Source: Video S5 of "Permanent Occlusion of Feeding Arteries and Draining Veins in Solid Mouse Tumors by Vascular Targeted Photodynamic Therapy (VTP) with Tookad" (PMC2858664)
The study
The authors graft MADB106 rat mammary carcinoma cells under the skin of the earlobe of CD1 nude mice, inject Tookad (10 mg/kg) into the tail vein while illuminating the ear with a 763 nm laser, and follow the blood vessels in and around the tumor by live imaging.

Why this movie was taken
To watch circulating blood cells in the tumor-supplying vessels before and during treatment. It is fluorescent intravital microscopy of an anaesthetised mouse, single greyscale panel. Leukocytes and platelets were stained in vivo with intravenous Rhodamine 6G just before the sensitizer; bright signal is the dye. The field is "vascular junction 1", where a tumor feeding artery and draining vein meet the tumor's small vessels; no label in the frames shown says which vessel is which. The printed clock runs from -40 s ("LC", light control: light without sensitizer) to 349 s; time 0 is VTP onset. 234 frames; even frame spacing is not confirmed. Scale not given.

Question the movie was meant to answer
Do the labelled blood cells and the vessels carrying them change during treatment, and if so where and when?

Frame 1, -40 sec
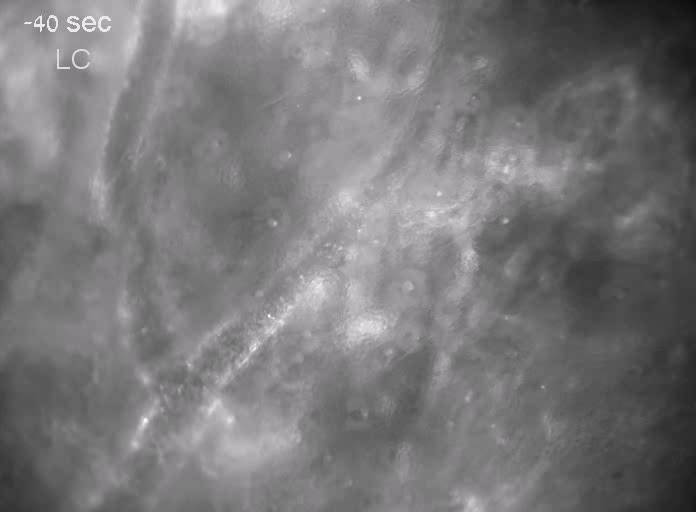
This is the blood supply of a mammary tumor graft in a mouse ear, at a junction where a feeding artery and draining vein meet the tumor's small vessels. Blood normally runs from artery through these small vessels to vein, with unstained red cells filling the lumen and leukocytes and platelets travelling among them. Rhodamine 6G, known to collect in mitochondria, marks those two nucleated or mitochondria-bearing blood elements and probably some of the endothelium, while red cells, which lack mitochondria, stay dark.

The experiment will add Tookad, which in other work stays largely within the circulation and, when illuminated, uses oxygen to make radicals inside the lumen. Endothelium, vessel-wall muscle and blood cells are therefore the likely first targets; constriction, platelet clumping or stasis could follow.

For now the tissue receives light alone, and the vessels look open. The long vessel and the wide oblique one that it meets both keep a broad dark lumen between brighter edges, with no plug visible. Fine bright grains line the oblique vessel, densest along one wall, and speckle its lumen near the junction; these are probably platelets and leukocytes, some perhaps already adherent, alongside stained endothelium. One frame cannot show flow or its direction, so artery and vein remain unassigned.

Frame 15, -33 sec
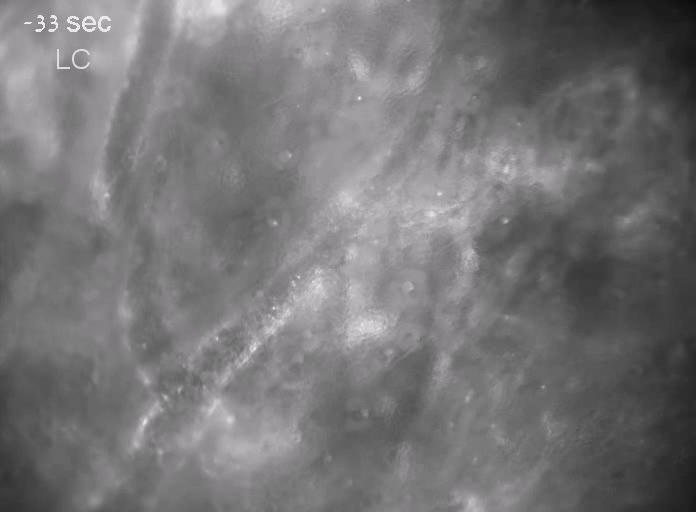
Blood drains through both vessels toward their junction under light alone, so they are probably two veins that meet there. In the oblique vessel most Rhodamine 6G-positive grains hold their places along the wall, while about ten labelled cells creep toward the junction and almost none the other way. They advance by no more than about a third of the vessel's width each second, too slowly for free blood cells, so they are probably leukocytes rolling on endothelium. Rolling usually follows the stream, and in other mouse tissues leukocyte contact with the wall is largely confined to venules [PMC5438556]. Most cells carried in mid-stream leave no track, probably because they move too fast.

In the long vessel, one labelled cell also creeps toward the junction, covering about half the vessel's width in seven seconds. Near the far end of the oblique vessel, a bright cell or small platelet cluster appears by about -37 s and stays almost in place, probably adherent.

Vessel width does not change, so brief adhesion and slow rolling belong to the baseline and cannot by themselves be credited to VTP later.

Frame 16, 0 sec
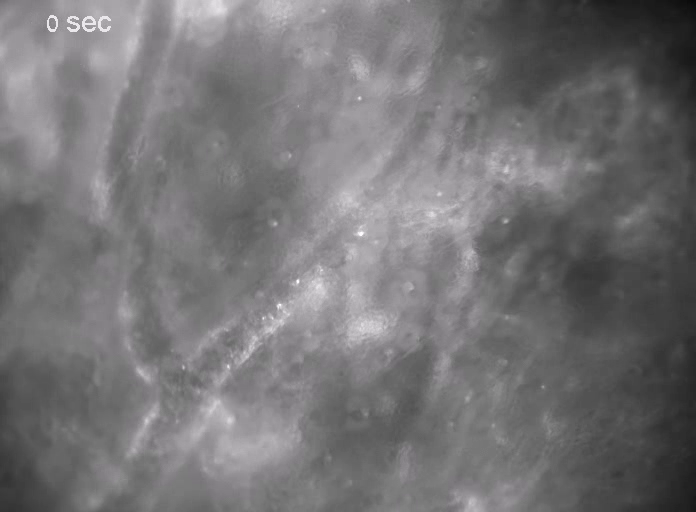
The tumor's blood supply reaches the start of VTP with its vessels still open, so this is the reference state for treatment. Between -33 s and 0 s the long vessel and the oblique vessel keep their widths and dark, red-cell-filled lumens, with no sign of constriction or a plug.

The labelled cells have turned over. Bright grains that lay at the junction are gone, as expected if platelets and leukocytes pass through or attach only briefly. Several bright cells or small platelet clusters now sit along the granular side of the oblique vessel. Two lie close to where bright spots were at -33 s and may be the same adherent cells, although replacement during the gap is possible. Another bright spot has appeared beyond the vessel's far end.

Any slight increase in attachment probably reflects baseline variation, since radicals made from Tookad have had essentially no time to act. These two moments alone do not reveal flow speed or direction.

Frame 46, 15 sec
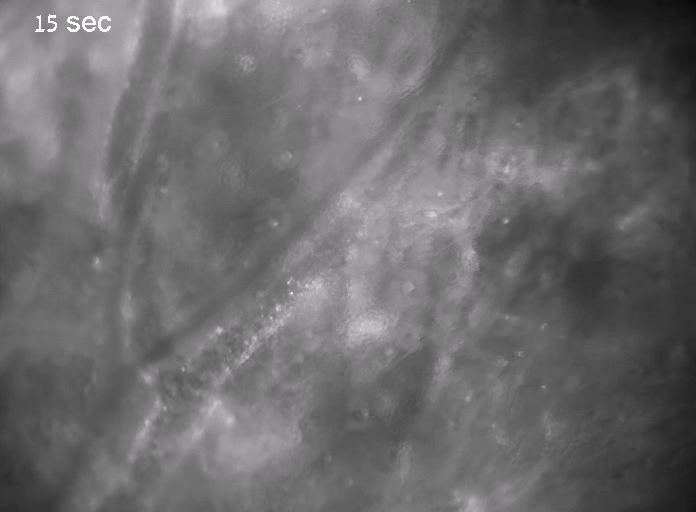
An artery that runs beside the veins has probably come into view, most likely because the blood inside it has changed. A smooth, straight dark lane borders the oblique vein and continues far beyond it. It is only a hint at 9 to 10 s, clear by 12 s and strong by 15 s along its whole visible length, when a similar lane runs beside, and seems to cross, the long vessel. The same study's Video S3 labels just this pairing, a narrow dark feeding artery beside a broader draining vein.

The timing fits Tookad-laden blood arriving through the arterial side: the drug has an absorption peak in the green, at 538 nm [PMC2395293], and could dim the fluorescence there. Arterial dilation or more red-cell filling could look similar, and a slight focus shift could contribute.

The oblique vein keeps its width, and its Rhodamine 6G-positive cells, probably leukocytes, go on rolling toward the junction; one in the long vein creeps the same way. Venous outflow therefore continues with no plug, and the junction looks like a venous confluence with an artery alongside that I had not recognised earlier.

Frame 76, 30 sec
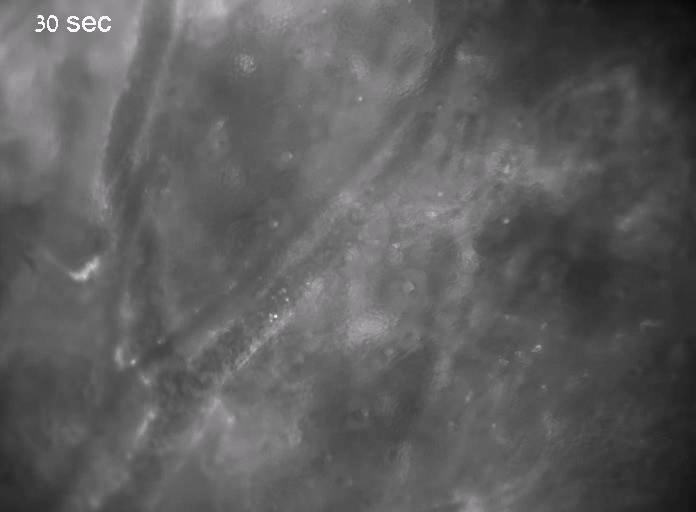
Platelets, perhaps with leukocytes, are probably starting to clump at particular sites, the first change in cell behaviour that may belong to VTP. Beside the long vein, a Rhodamine 6G-positive spot already present at 15 s enlarges abruptly by 20 s into an elongated mass, then holds its place as a crescent through 30 s without further growth. A faint thread trails from it, so it may lie in a small side branch. A smaller bright deposit appears where the long vein meets the junction at about 22 s and also persists. Radical damage to endothelium or platelets could trigger this, though an embolus lodging there would look similar.

In the oblique vein, one bright cell or cluster stays fixed from about 22 s while its neighbours still roll toward the junction, though fewer of them do so than earlier. Firm adhesion therefore coexists with continuing outflow.

The presumed artery's dark lane loses roughly a fifth of its contrast while the veins darken and the surrounding tissue dims. This fits Tookad passing from artery to veins, but less blood in the artery or bleaching could contribute.

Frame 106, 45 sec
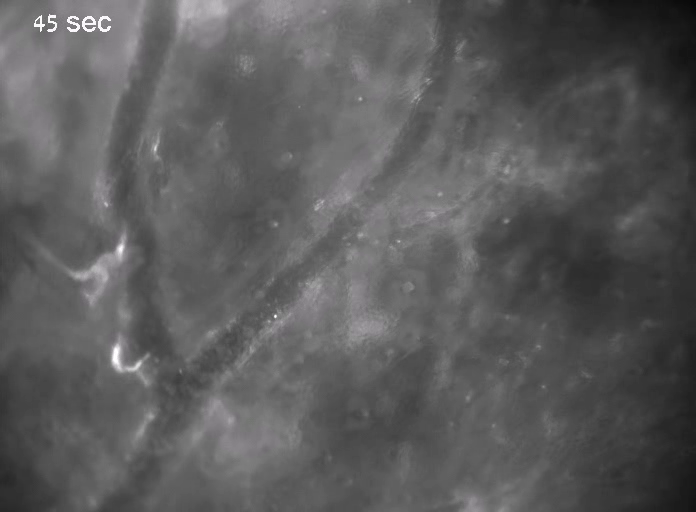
The presumed artery probably empties or narrows now, and rolling in the vein dies away just afterwards. Its dark lane disappears along the whole visible length between about 31 and 34 s. Near the junction the lane becomes thinner as it goes; farther out it mainly fades, so drug leaving the artery remains possible. A few small Rhodamine 6G-positive grains become visible along it at the same time, one apparently moving away from the junction, opposite to the venous stream. In the oblique vein, rolling cells become scarce and most stall by about 38 s. Less arterial inflow would weaken venous outflow in this order, though stronger adhesion could also stop rolling. In the same study's Video S3, the labelled feeding artery likewise loses its dark lane by about one minute.

Deposits meanwhile build on the arterial side. Beside the long vein, the crescent extends into a forked strand that reaches the vessel wall by about 37 s, and the junction deposit grows into a hook. Platelets, perhaps with leukocytes, may be accumulating on injured endothelium; their smooth outlines also allow Rhodamine 6G released from damaged wall cells.

The veins and the trunk beyond their junction keep their widths and darken, from Tookad, from slower blood with less oxygen, or both.

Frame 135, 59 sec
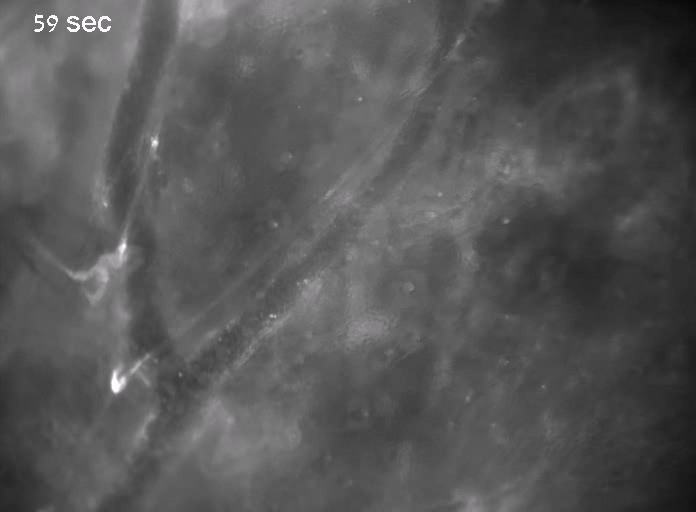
Blood still drains through the veins, but now slowly enough for single cells to be followed, while the presumed feeding artery probably stays narrowed. One Rhodamine 6G-positive cell travels down the oblique vein to the junction between about 50 and 59 s, covering first about one and then about two vessel widths each second. Another creeps toward the junction in the long vein from about 54 s. Rolling in the oblique vein has nearly ceased, so cells are either adherent or carried past. Its long-lasting adherent cell becomes a pair by about 54 s, probably because a second cell attached.

Where the artery's dark lane ran at 15 s, thin bright lines emerge: one beside the oblique vein from about 50 s, and another that crosses the long vein from about 52 s and links the strand to a bright deposit on the far side. An artery whose muscle contracts would bring its stained walls together into such lines; less dark blood or a focus shift could also reveal them.

The hook at the junction snaps into a V between 52 and 54 s, its straight arm roughly in line with the arterial track. A contracting segment may have pulled straight, or a clot shifted. Some of these deposits probably belong to the artery. The veins keep their width.

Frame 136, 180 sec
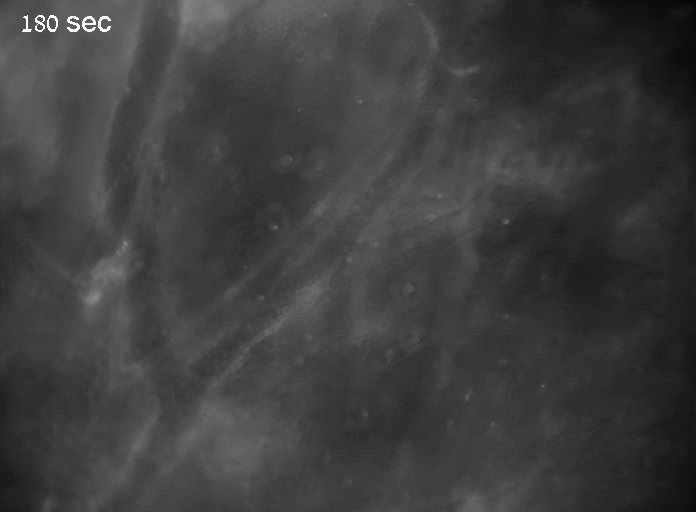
Over these two unrecorded minutes the oblique vein loses the Rhodamine 6G-positive grains and the adherent pair on its wall, although the walls remain apart. Its lumen looks smoother and perhaps slightly narrower, by no more than about a fifth beside the presumed artery; the long vein keeps its outline. A smaller supply of platelets and leukocytes from a narrowed artery would fit. Detachment, photobleaching or Rhodamine 6G loss from damaged cells could also explain the loss, and one frame cannot show whether blood still moves.

The wall-associated signal is changing too. The junction deposit and its straight arm vanish, while the forked strand beside the long vein blurs into a hazy patch with a few beads. Dim spots outside the vessels persist, so neither defocus nor general dimming explains this well. Injured wall cells probably lose mitochondrial dye into their surroundings, though a clot may have broken up or moved. My reading of these deposits as lasting platelet clumps now looks weaker.

The presumed artery's bright lines fade into a fainter band, so its constriction remains unconfirmed.

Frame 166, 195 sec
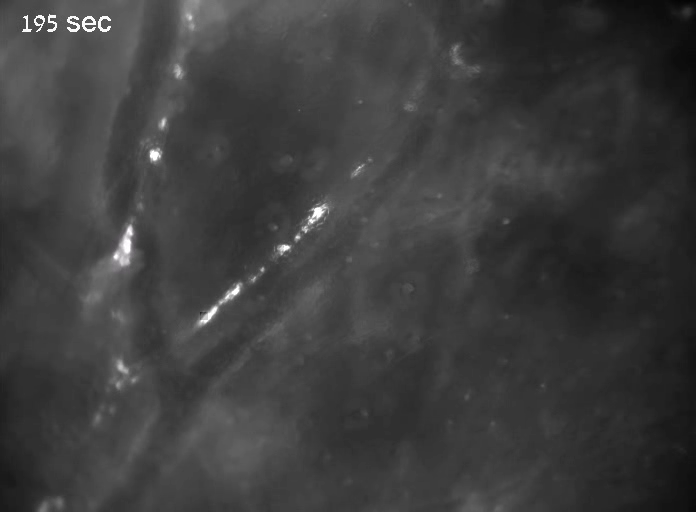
Platelet clots, perhaps with trapped leukocytes, are probably forming at many points along the presumed feeding artery. Rhodamine 6G-positive clumps appear at the junction by 181 to 182 s and by 185 s at scattered sites along the arterial track beside the oblique and long veins. They brighten in place, and smaller beads fill the gaps until a broken string lines the lumen by 193 s. Near-simultaneous onset suggests widespread injury seeding platelets rather than one travelling embolus. Because it begins within seconds of recording starting again, the imaging light may also contribute.

At about 195 s, within half a second, most of the junction clump and the small beads beyond it vanish while an elongated mass appears at the near end of the string. The string gains roughly what the junction loses, so material probably tore loose and lodged there. That implies arterial flow away from the junction, opposite to the venous stream, though the transit itself is unseen.

No labelled cell is seen passing down the oblique vein until about the moment of that jump. A clot that gave way could have let flow pick up, but the coincidence rests on one event. The broad veins keep their open outlines.

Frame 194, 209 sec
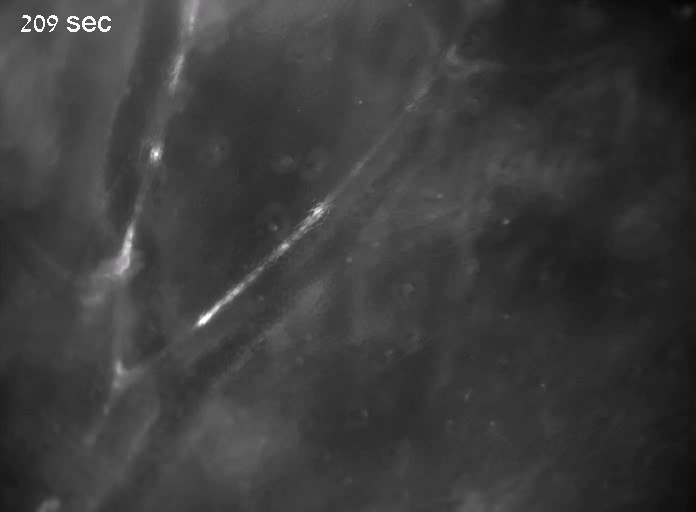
The presumed feeding artery is probably closing down along its length, with its clots drawn into a narrow cord, but blood still drains through the oblique vein. Several faintly labelled cells pass down that vein toward the junction, at about one and a half vessel widths each second near 197 s and only about half a width each second after 203 s. Venous outflow is therefore present and slowing, and some blood must still reach this vein, through the artery or from other branches.

Most of the separate Rhodamine 6G-positive clumps join by about 200 s. By 202 s a thread continues from the string beside the oblique vein to its far branch point, and fragments at the junction become a fine, continuous fork. Contraction of wall muscle would press stained walls and platelets together this way; spread of dye from injured cells could also join the beads.

The cord beside the oblique vein then smooths and loses about two fifths of its signal between 197 and 209 s, as leakage or bleaching would do. Its brightest clumps stay in place and none visibly washes downstream, so flow inside the artery itself is probably slow or stopped. The lines follow much the same path as at 59 s, which strengthens the case for constriction then, perhaps followed by partial reopening.

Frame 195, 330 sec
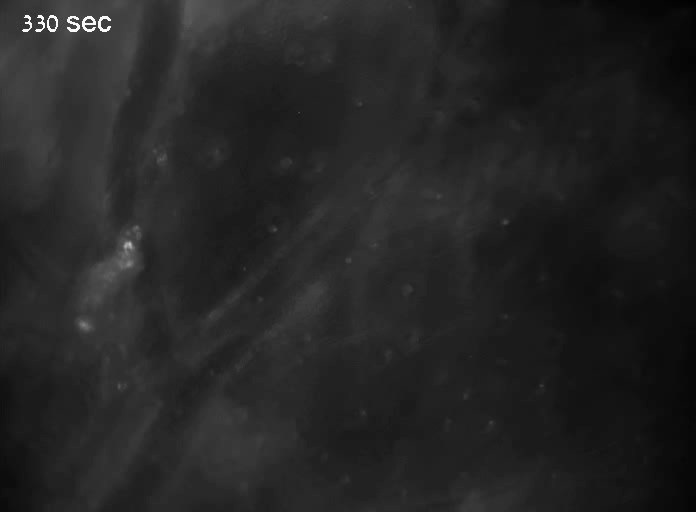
The presumed feeding artery has lost its cord of Rhodamine 6G signal, probably because it relaxed, or its clots broke up, during the two minutes between these frames. Beside the oblique vessel the sharp string is replaced by a broader, faint band on the same path, as expected if pressed-together walls have separated. Bleaching or dye loss from injured cells could also contribute, since the whole field is dimmer, but small spots outside the vessels persist. Returned flow is not shown.

Injury seems to last where the side branch meets the long vessel. The smooth clump there has become a cluster of separate bright grains, probably remnants of platelets and leukocytes, and haze now reaches outward to a new bright deposit, perhaps from leaking dye. Elsewhere only dim grains mark earlier clumps.

The presumed veins keep their open outlines. As at 180 s, the lines have faded, so my suggestion of progressive closure at 209 s was too strong; narrowing and clotting may come in reversible episodes.

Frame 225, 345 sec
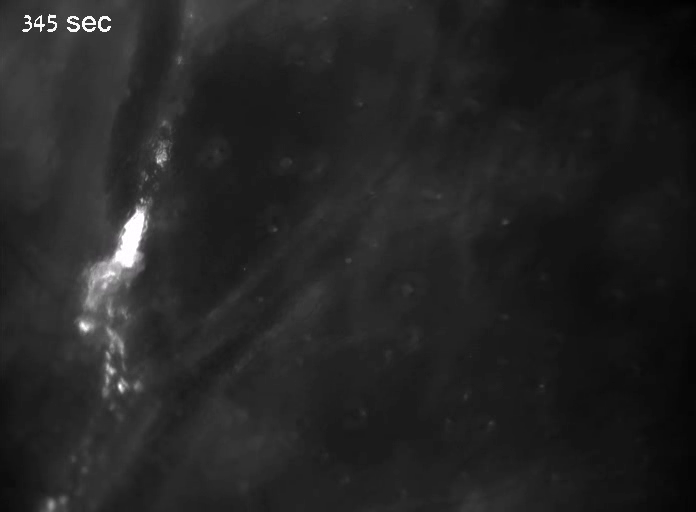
Platelets, probably with trapped leukocytes, appear to be building a large clot where the side branch meets the long vein. The separate Rhodamine 6G-positive grains there brighten in place and merge into a solid mass by about 337 s, then the mass lengthens more slowly away from the junction. A loose trail of grains continues beyond it beside the long vein's dark lumen, so the clot probably lies in the accompanying artery or its branch. Growth from a fixed seed suggests that some blood still delivers platelets, though this does not show whether the clot blocks flow; no labelled cell is seen passing down the oblique vein, unlike at 209 s.

Toward the junction, elongated grains brighten from about 335 s in two roughly parallel rows, and further grains brighten along the trunk beyond the junction. They may be injured endothelial cells or platelets coating walls; dye unquenching in damaged cells could contribute to all of these signals.

The band beside the oblique vein only fades, so the new response favours one arterial route, from the trunk to the branch beside the long vein. The grains I called remnants at 330 s now look more like the start of this clot.

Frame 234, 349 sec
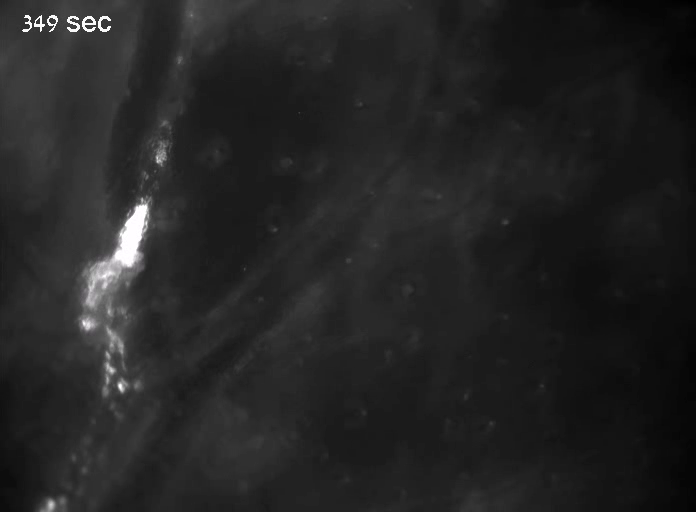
The core of the clot where the side branch meets the long vein has stopped visibly growing, but material around it is still gaining signal. Over these four seconds the saturated core keeps nearly the same length and outline, although saturation would hide further packing of platelets inside it. The haze on its outer side brightens by about a fifth, and grains along the trunk beyond the junction by about a third, while the two rows near the junction level off. Platelets may still be settling at these edges, or dye may be leaking from injured cells. No fragment leaves, so the clot is firmly anchored. Four seconds is too short to tell a lasting plug from a pause.

No labelled cell is seen moving down the oblique vein, so its outflow has probably slowed further or stopped, although unstained red cells could still pass. The veins keep their outlines to the end, with no large clot visible in them. Across the treatment, the strongest deposits formed along the presumed feeding artery and its branch, in episodes rather than as one steady closure. That pattern fits arterial injury with platelet clumping, but complete stasis remains unproven here.

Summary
Blood enters this tumor-graft ear bed by a feeding artery and leaves by veins. Tookad, when illuminated, should make radicals inside the vessels, putting endothelium, wall muscle and platelets first in line. Under light alone (-40 to -33 s) Rhodamine 6G-labelled cells, probably leukocytes, roll toward the junction in both broad vessels, which are therefore probably veins. From 10 to 15 s a presumed artery appears beside them as a dark lane; it vanishes between 31 and 34 s, and rolling in the oblique vein mostly stalls by about 38 s. From 20 s bright deposits build at a side branch and the junction, and by 59 s thin lines trace the arterial path, probably a narrowing. By 180 s the lines and most deposits have faded and the wall grains of the oblique vein are gone. Clumps reappear along the artery from 181 s, one probably breaks loose at 195 s, and they join into a cord by 209 s, while cells still drain down the oblique vein at a falling speed. The cord is gone by 330 s. A mass, probably platelets with leukocytes, then grows at the side branch, its core steady by 349 s, with no labelled cell seen moving in the oblique vein.

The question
Yes, both change. Labelled material collects mainly along the presumed artery and its branch: at 20 to 59 s, at 181 to 209 s, and as a large clot at 330 to 349 s, none of it present at -40 to 0 s. In the oblique vein, rolling stops by about 38 s; cells first too fast to follow pass at one to two vessel widths each second at 50 to 59 s, and at about half a width by 209 s. The artery probably narrows from 31 to 34 s and again near 209 s; the veins narrow little, if at all, and show no large clot. Arterial identity is an inference, supported by the labelled artery and vein pair in the same study's Video S3, and complete stasis is not shown. Bleaching, dye leakage and unrecorded gaps (59 to 180 s, 209 to 330 s) limit the reading, and one junction without a sensitizer-only control cannot prove cause.

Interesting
First, the arterial lane goes just before rolling in the vein stalls, and venous cells are slower later. This suggests that inflow fails first while the veins stay open. I am fairly sure of the order, less of the cause, since drug leaving the artery could also erase the lane. A plasma tracer with fast imaging of both vessels, with and without a vasodilator, would test it.

Second, deposits fade across each gap and return within about one to five seconds after recording resumes. Reversible spasm and unstable clots are possible, but the imaging light may contribute: Tookad has an absorption peak at 538 nm [PMC2395293], and a related rhodamine makes singlet oxygen under 520 to 530 nm light [PMC11503488]. I am sure of the timing, unsure of the reason, as it is not known whether that light stayed on in the gaps. Brief, sparse imaging, and dye with imaging light but no Tookad, would separate these.

Third, the side-branch site that brightens at 20 to 30 s carries signal again at 209 s and the large clot at 349 s. Early endothelial injury or disturbed flow may prime it. I am fairly sure of the location, unsure why; mapping flow before treatment and endothelial damage afterwards across many branches would test it.

